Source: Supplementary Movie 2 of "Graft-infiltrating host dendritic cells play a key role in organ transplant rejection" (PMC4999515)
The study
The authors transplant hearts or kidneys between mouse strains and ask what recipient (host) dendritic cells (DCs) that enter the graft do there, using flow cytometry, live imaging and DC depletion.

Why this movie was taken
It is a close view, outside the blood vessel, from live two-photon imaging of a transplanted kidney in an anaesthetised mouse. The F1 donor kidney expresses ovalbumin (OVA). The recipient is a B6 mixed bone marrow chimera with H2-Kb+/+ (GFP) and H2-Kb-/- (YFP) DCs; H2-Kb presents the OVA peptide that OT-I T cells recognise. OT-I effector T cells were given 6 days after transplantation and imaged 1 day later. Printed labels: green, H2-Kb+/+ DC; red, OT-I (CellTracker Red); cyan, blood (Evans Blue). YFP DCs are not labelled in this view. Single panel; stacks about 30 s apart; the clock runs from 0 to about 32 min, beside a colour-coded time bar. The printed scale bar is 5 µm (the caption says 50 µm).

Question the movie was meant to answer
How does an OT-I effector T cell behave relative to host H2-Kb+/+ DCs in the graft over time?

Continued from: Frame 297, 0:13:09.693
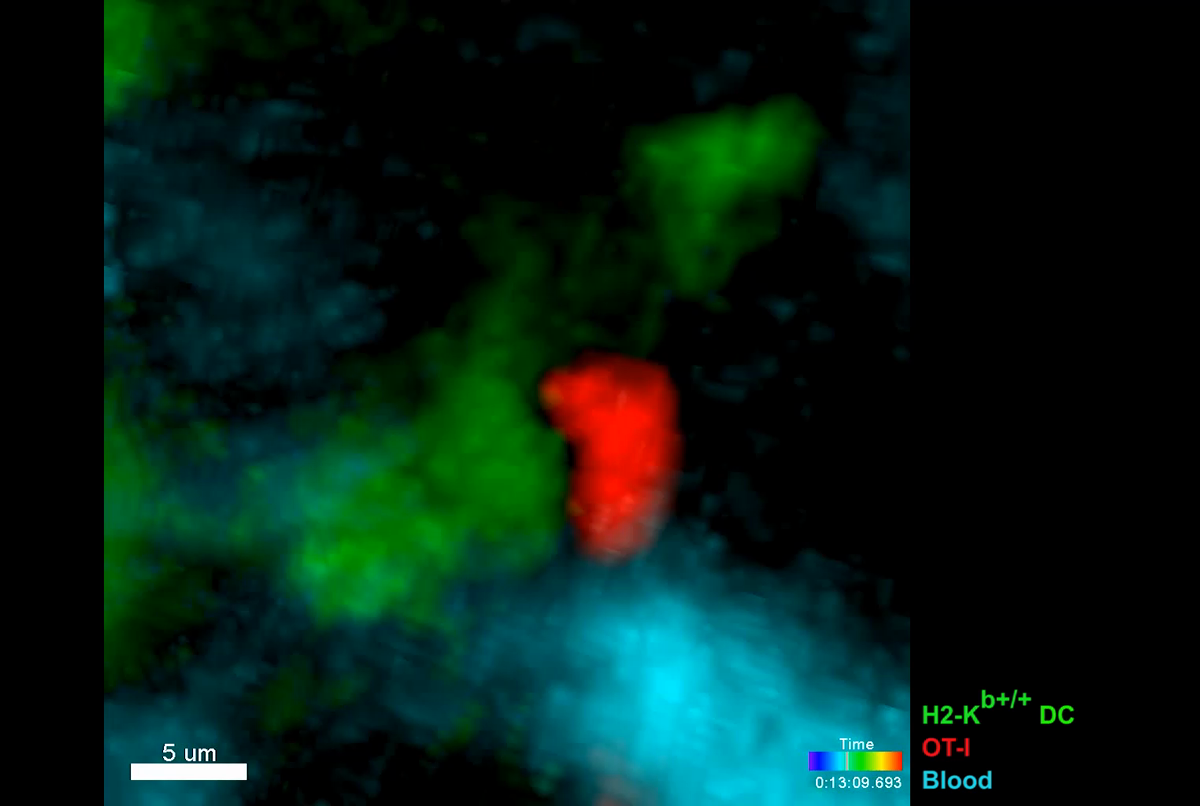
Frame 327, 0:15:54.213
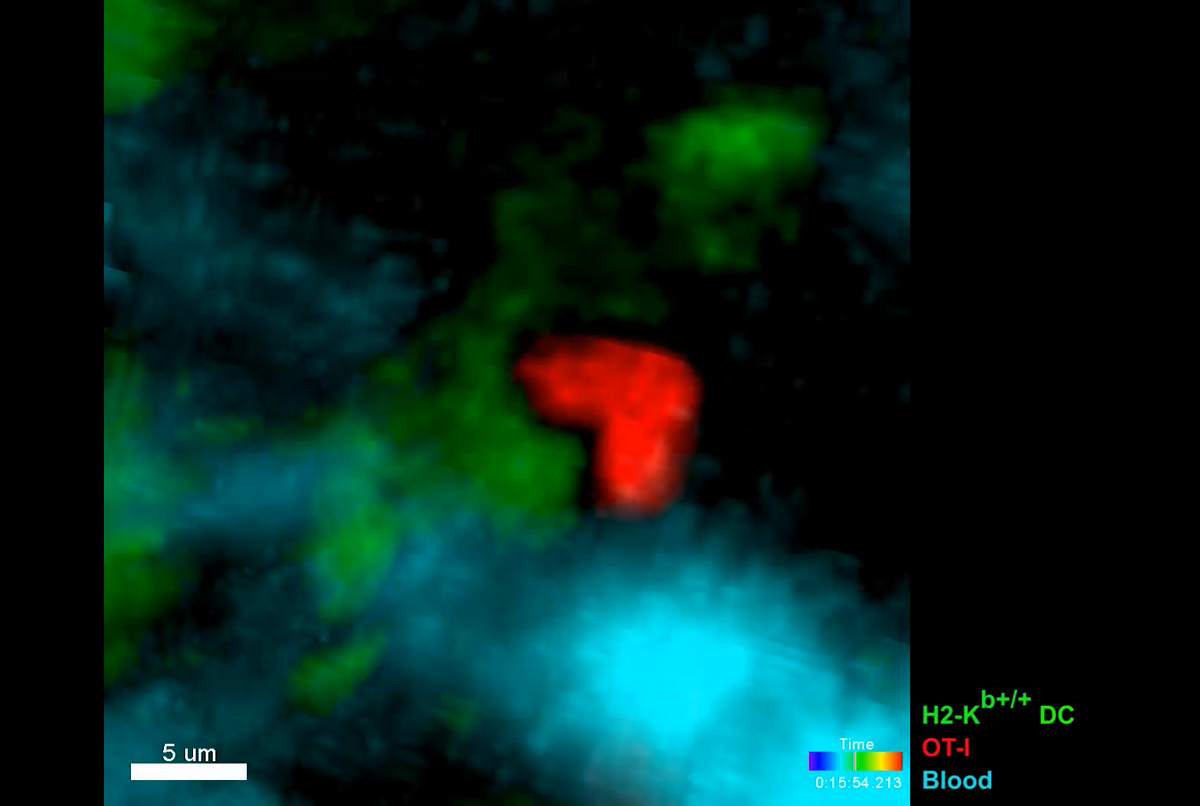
The OT-I cell stays on the flank of its H2-Kb+/+ DC and reaches over its shoulder instead of making another full crossing. The upper lobe broadens by 13:42 and becomes a tapered arm by 14:15. It persists to 15:54, when it is thicker and meets the flank body at nearly a right angle. The arm advances about 1 µm over the DC while the lower end draws back about 2 µm, nearly half of it tissue drift. Allowing for that drift, the cell's centre moves less than 1 µm in 2.7 min, so here the cell is close to arrested while still reshaping. Actin probably fills the arm while myosin withdraws the opposite end, perhaps around an adhesion at the shoulder.

The arm borders or overlaps DC GFP, but the gap beside the flank persists. The GFP spots at 13:09 are largely gone by 13:42, which argues against lasting membrane uptake. The DC's vessel-side GFP fades as plasma brightens, so depth may have changed. Nearly 16 minutes beside this DC strengthens the case for retention, though the cause remains untested.

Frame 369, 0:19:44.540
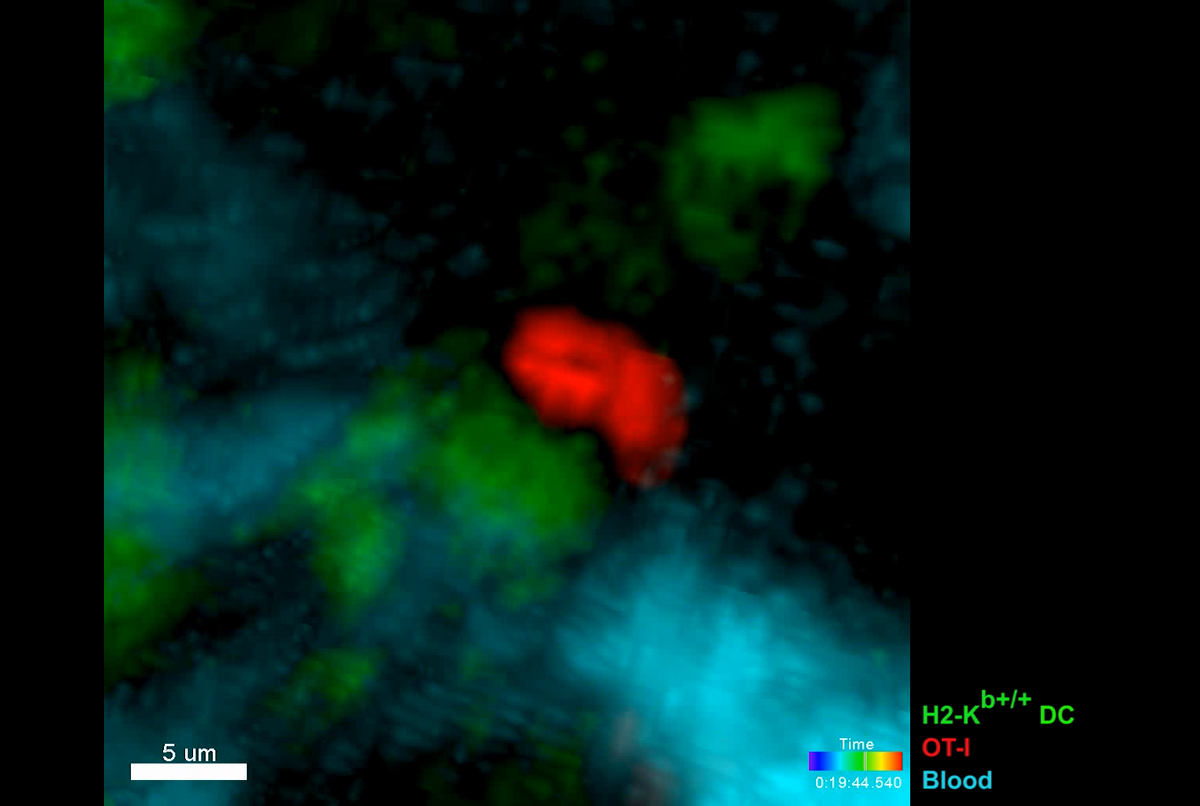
The OT-I cell stays almost still at the shoulder of its H2-Kb+/+ DC for nearly three more minutes, then starts shifting its body over the DC's upper end again, so the patrol continues with long pauses. Until 18:38 it keeps its bent shape and moves no faster than the tissue. By 19:11 the lower end has drawn back. By 19:44 the upper lobe has swollen and the centre has moved nearly 2 µm in about half a minute while the DC barely moves, leaving a two-lobed cell curved along the DC's outline. Myosin probably squeezes the rear, pushing cell contents into the actin-rich upper lobe.

A thin dark line remains along the hollow, so close fit does not prove an extensive synapse. As plasma brightens to 18:05, GFP shrinks and parts into a body beside the T cell and a second body nearer the vessel; much of it returns by 19:44. A reversible depth change explains this better than shrinkage, and the broad 'one DC' may be two close neighbours. The farther DC remains separate. Nearly 20 minutes of association argues further against a chance encounter, without identifying its cause.

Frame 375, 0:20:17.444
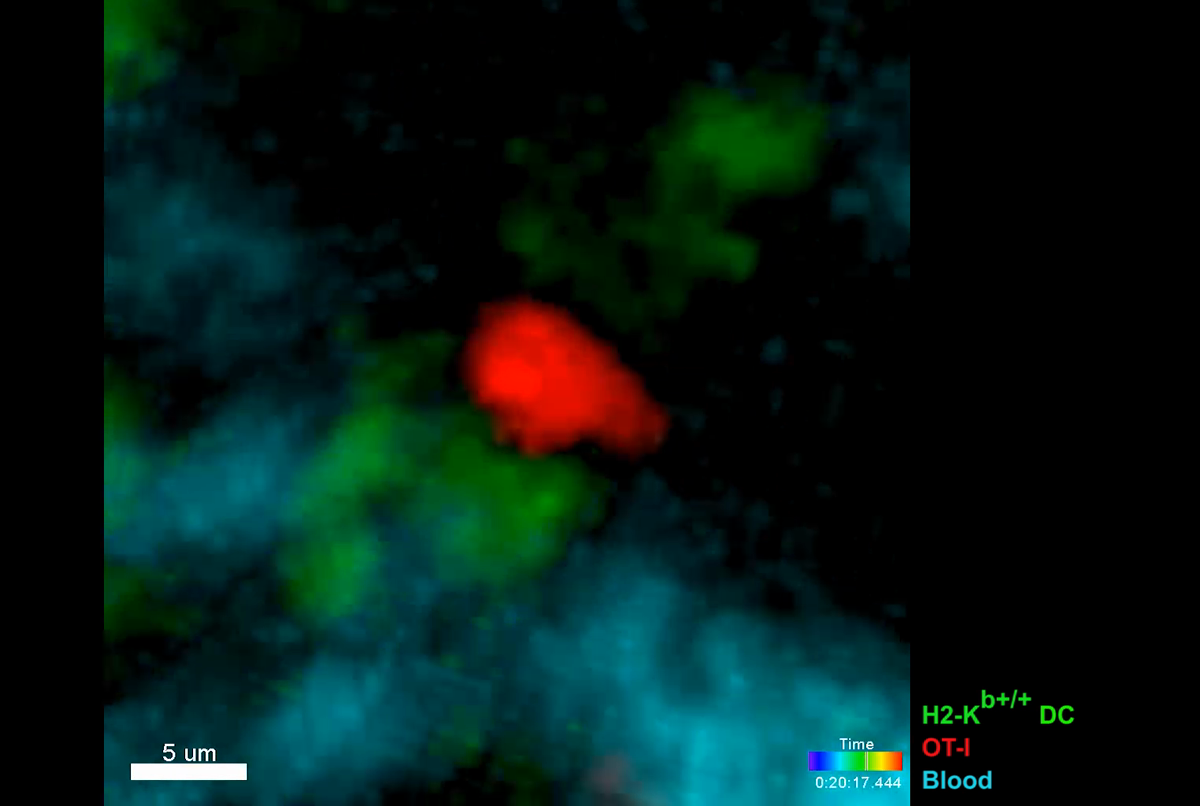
The OT-I cell completes its crossing from the flank to the upper end of its H2-Kb+/+ DC, its third move in that direction, gathering its body there and pulling its rear off the flank. In about half a minute its two lobes merge into a wedge, with a broad front over the DC and a tapered, dimmer tail on the flank side. The front advances and the tail tip lifts by about 1.5 µm each. The DC's main body shifts about 1 µm, partly along with the front and against the tail's lift, so the cell gains roughly 1 µm on the DC in front and 2 µm behind. This is the shape of a polarised crawling cell: actin probably widens the front and myosin squeezes the rear.

The hollow facing the DC fills out, and the cell body now meets the DC's top edge with little dark gap, although one persists under the tail. Closer contact is plausible, but the dimmer plasma signal suggests that depth changed too. The farther DC's faint processes reach to within about 1–2 µm of the T cell without clear contact, so a handover is possible but not seen.

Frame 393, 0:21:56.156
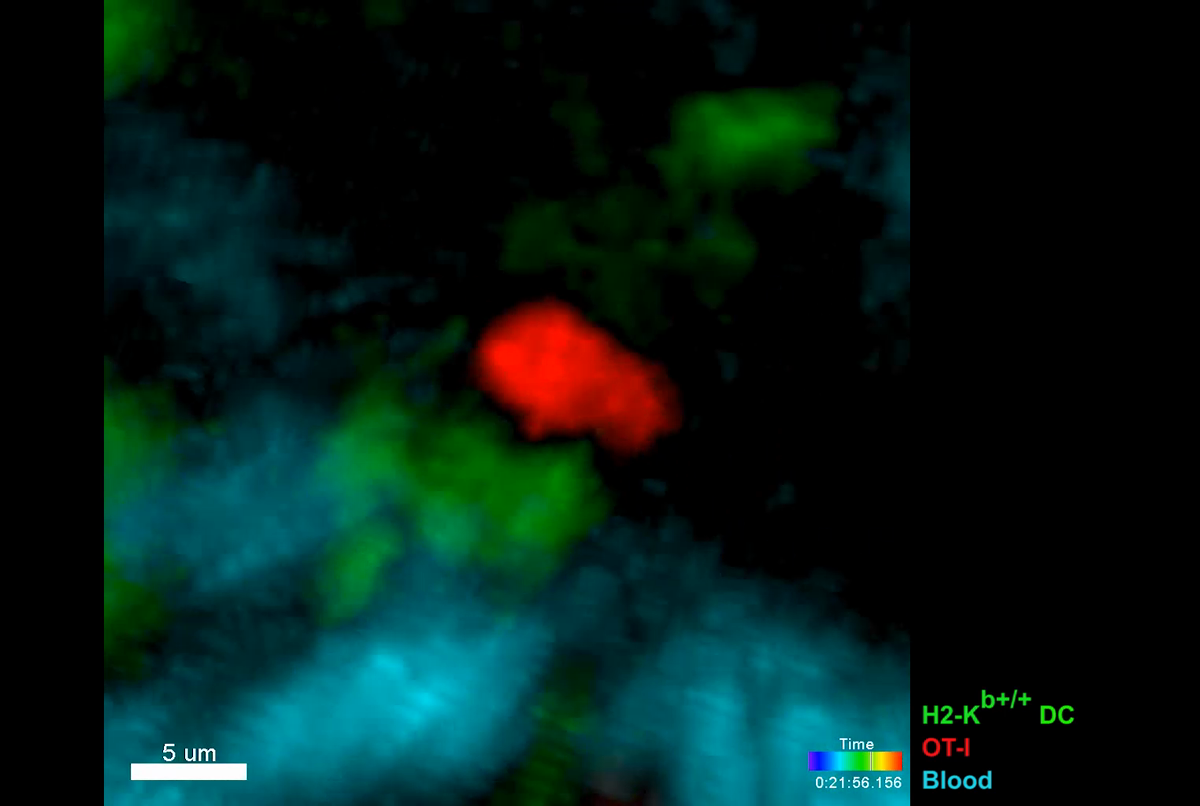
The OT-I cell stalls over the upper end of its H2-Kb+/+ DC after completing the crossing at 20:17. Its centre ends less than about 1 µm from where it began 1.6 min earlier, while its outline keeps changing. By 20:50 the tail has shortened and rounded, and a small point has formed at the opposite end. By 21:23 that point has gone, a blunt corner faces away from the near DC, and the tail has re-extended. By 21:56 the corner has withdrawn too, leaving a bar-shaped cell with a thicker flank-side lobe. Actin is probably building brief, competing protrusions, none of which pulls the body along.

The T cell's lower corner touches or overlaps the DC's top edge at 20:50, but a thin dark line separates them by 21:56, so the closer contact was brief or depended on depth, as the brightening plasma nearby also suggests. The farther DC's processes stay faint and separate. Restlessness without departure fits retention near this DC more than firm arrest.

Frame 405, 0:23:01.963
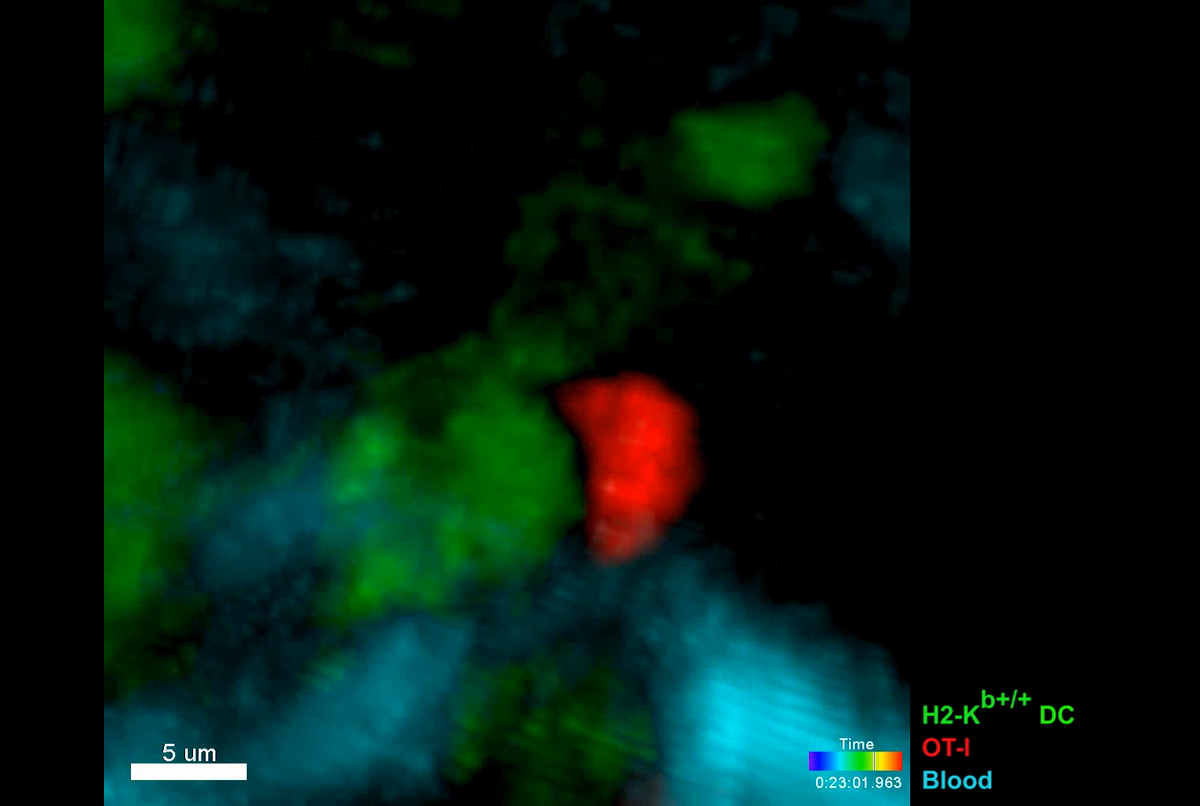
The OT-I cell breaks its stall and crosses back to the flank of its H2-Kb+/+ DC, its third clear return there. The flank-side lobe leads: by 22:29 it has pushed about 3 µm down around the DC's corner while the rest still spans the upper end, bending the cell nearly at a right angle. By 23:01 the trailing lobe has shrunk to a blunt point, and the body lies along the flank with its hollow facing the DC. Actin probably built the front first, with myosin then drawing in the rear. The protrusions at 21:56 were therefore not all futile.

The cell's centre moves 4–5 µm in 1.1 min, while the farther DC drifts less than 1 µm. A dark gap remains along the flank, so continuous contact is not shown. GFP again fills the vacated site and now runs into the faint processes near the farther DC; whether these join or merely overlap is unclear. The T cell's lower tip overlaps plasma signal, perhaps only in projection. Returning along the DC, rather than leaving, favours retention.

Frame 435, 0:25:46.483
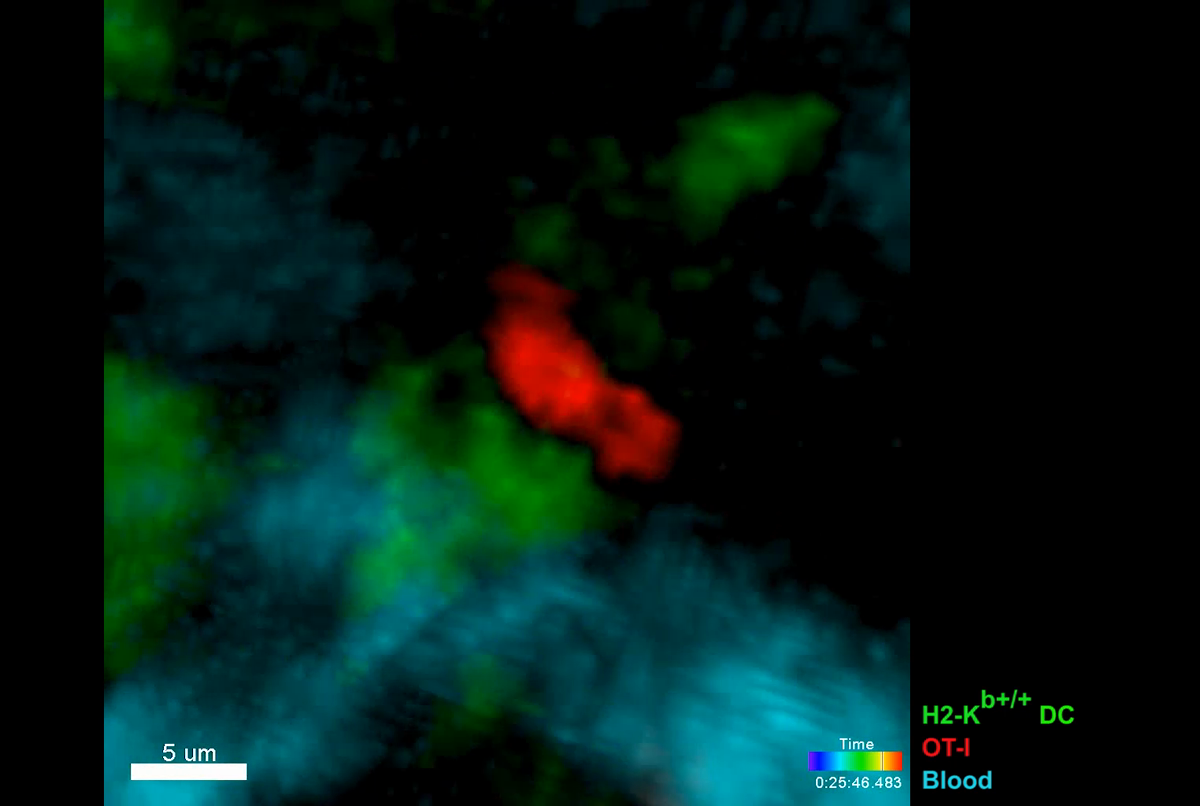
The OT-I cell leaves the flank again and crawls over the upper end of its H2-Kb+/+ DC, so the last return was another stop on the patrol. Until 24:07 it stays compact beside the DC, and the dark gap narrows. At 24:40 a thin arm reaches around the DC's shoulder, its tip overlapping GFP. By 25:13 the arm has thickened and lengthened, and by 25:46 most of the body has moved into it, leaving a waisted rear lobe at the corner. Actin probably builds the arm first; myosin then squeezes the body through, drawing the rear up about 2 µm in the last half minute.

The cell's centre moves about 4 µm while the farther DC barely shifts. Its dim tip now points toward the faint processes between the DCs, within about 1 µm, but no handover is visible. GFP again disappears where the T cell arrives: it may push a thin DC process aside or simply mask it. A dark line still follows much of the interface, so retention looks mobile rather than a fixed synapse.

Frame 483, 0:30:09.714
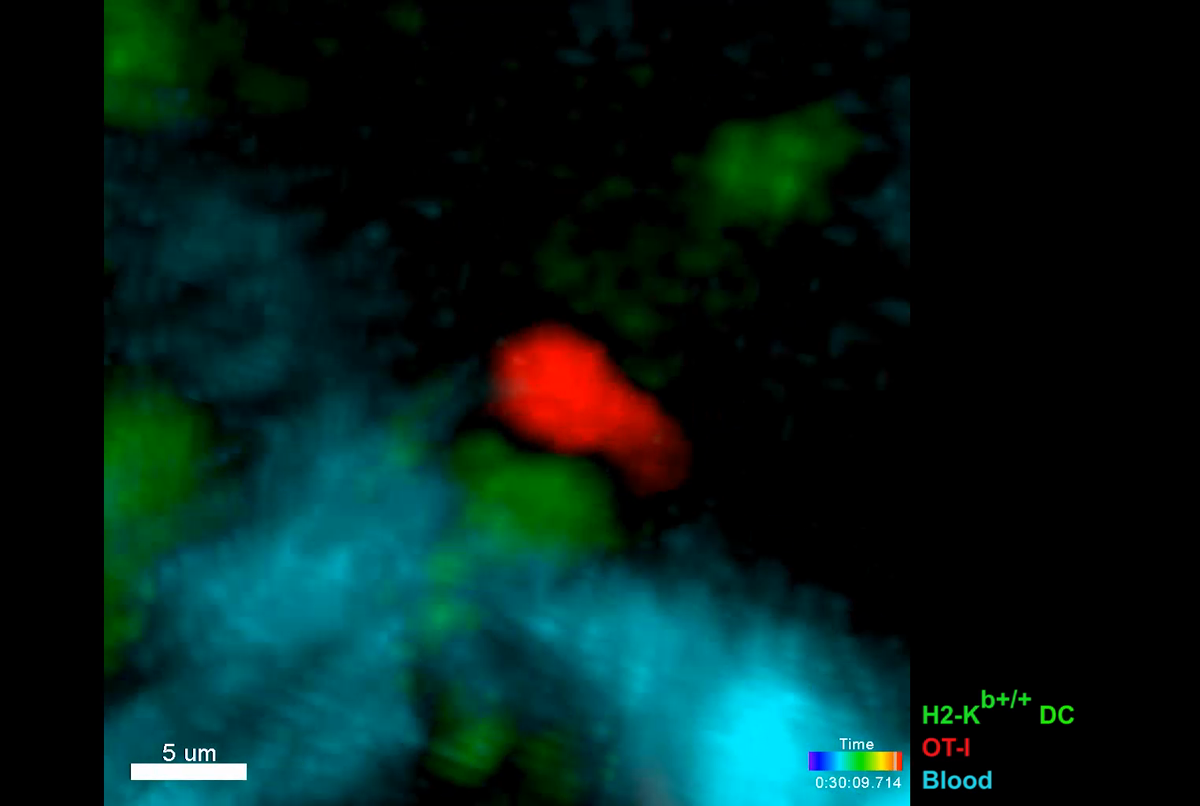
The OT-I cell finishes its crossing, pauses over the upper end of its H2-Kb+/+ DC, then extends back toward the flank. By 26:19 its centre has moved about another 2 µm as the rear lobe shrinks to a tail and the body fills the front, making the cell a compact wedge by 26:52. The tip that pointed toward the processes between the DCs fills out, then withdraws about 2 µm relative to the farther DC, so no handover followed. The tail re-extends from 28:31 and is a thick but dimmer arm by 30:09. In these last minutes the centre sinks back only slowly, ending 1–2 µm from its 25:46 position after allowing for tissue drift. Myosin probably draws in one end while actin rebuilds the other, perhaps beginning another return.

From 27:58 to 29:03 a thin GFP process curves toward or meets the T cell's far edge, possibly a second contact. It is gone by 30:09, when vessel-side GFP has also faded and plasma brightened, so depth could explain the loss. A thin dark line remains along the DC's top. Thirty minutes beside this DC supports mobile retention, with antigen dependence still untested.

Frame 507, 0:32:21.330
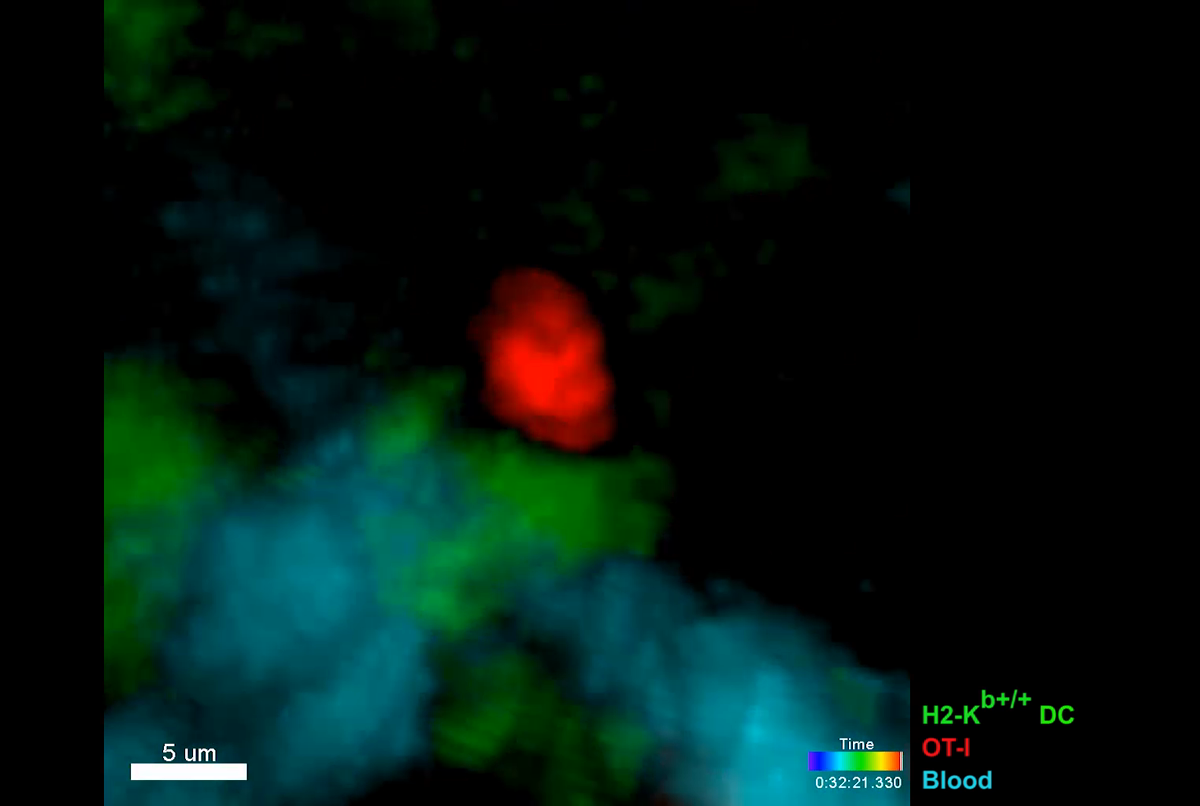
The OT-I cell abandons the return to the flank that I suggested at 30:09 and turns to stand end-on above its H2-Kb+/+ DC. The flank arm shrinks to a small tip by 30:42 and is gone by 31:15, while a dim lobe grows from the opposite side, away from the DC. By 31:48 the cell is a spindle whose lower tip touches or overlaps the DC's top edge; by 32:21 it is shorter and a thin dark line separates them. Myosin probably retracted the arm as actin built the outward lobe, perhaps with the lower end still tethered by adhesion.

The cell's centre moves only about 2 µm relative to the farther DC in 2.2 min. The near DC's GFP spreads about 2 µm into the vacated flank, though the fading farther DC and plasma suggest depth changed too. The narrower interface could precede detachment, but none is seen. Thirty-two minutes near one DC fits mobile retention, with antigen dependence untested.

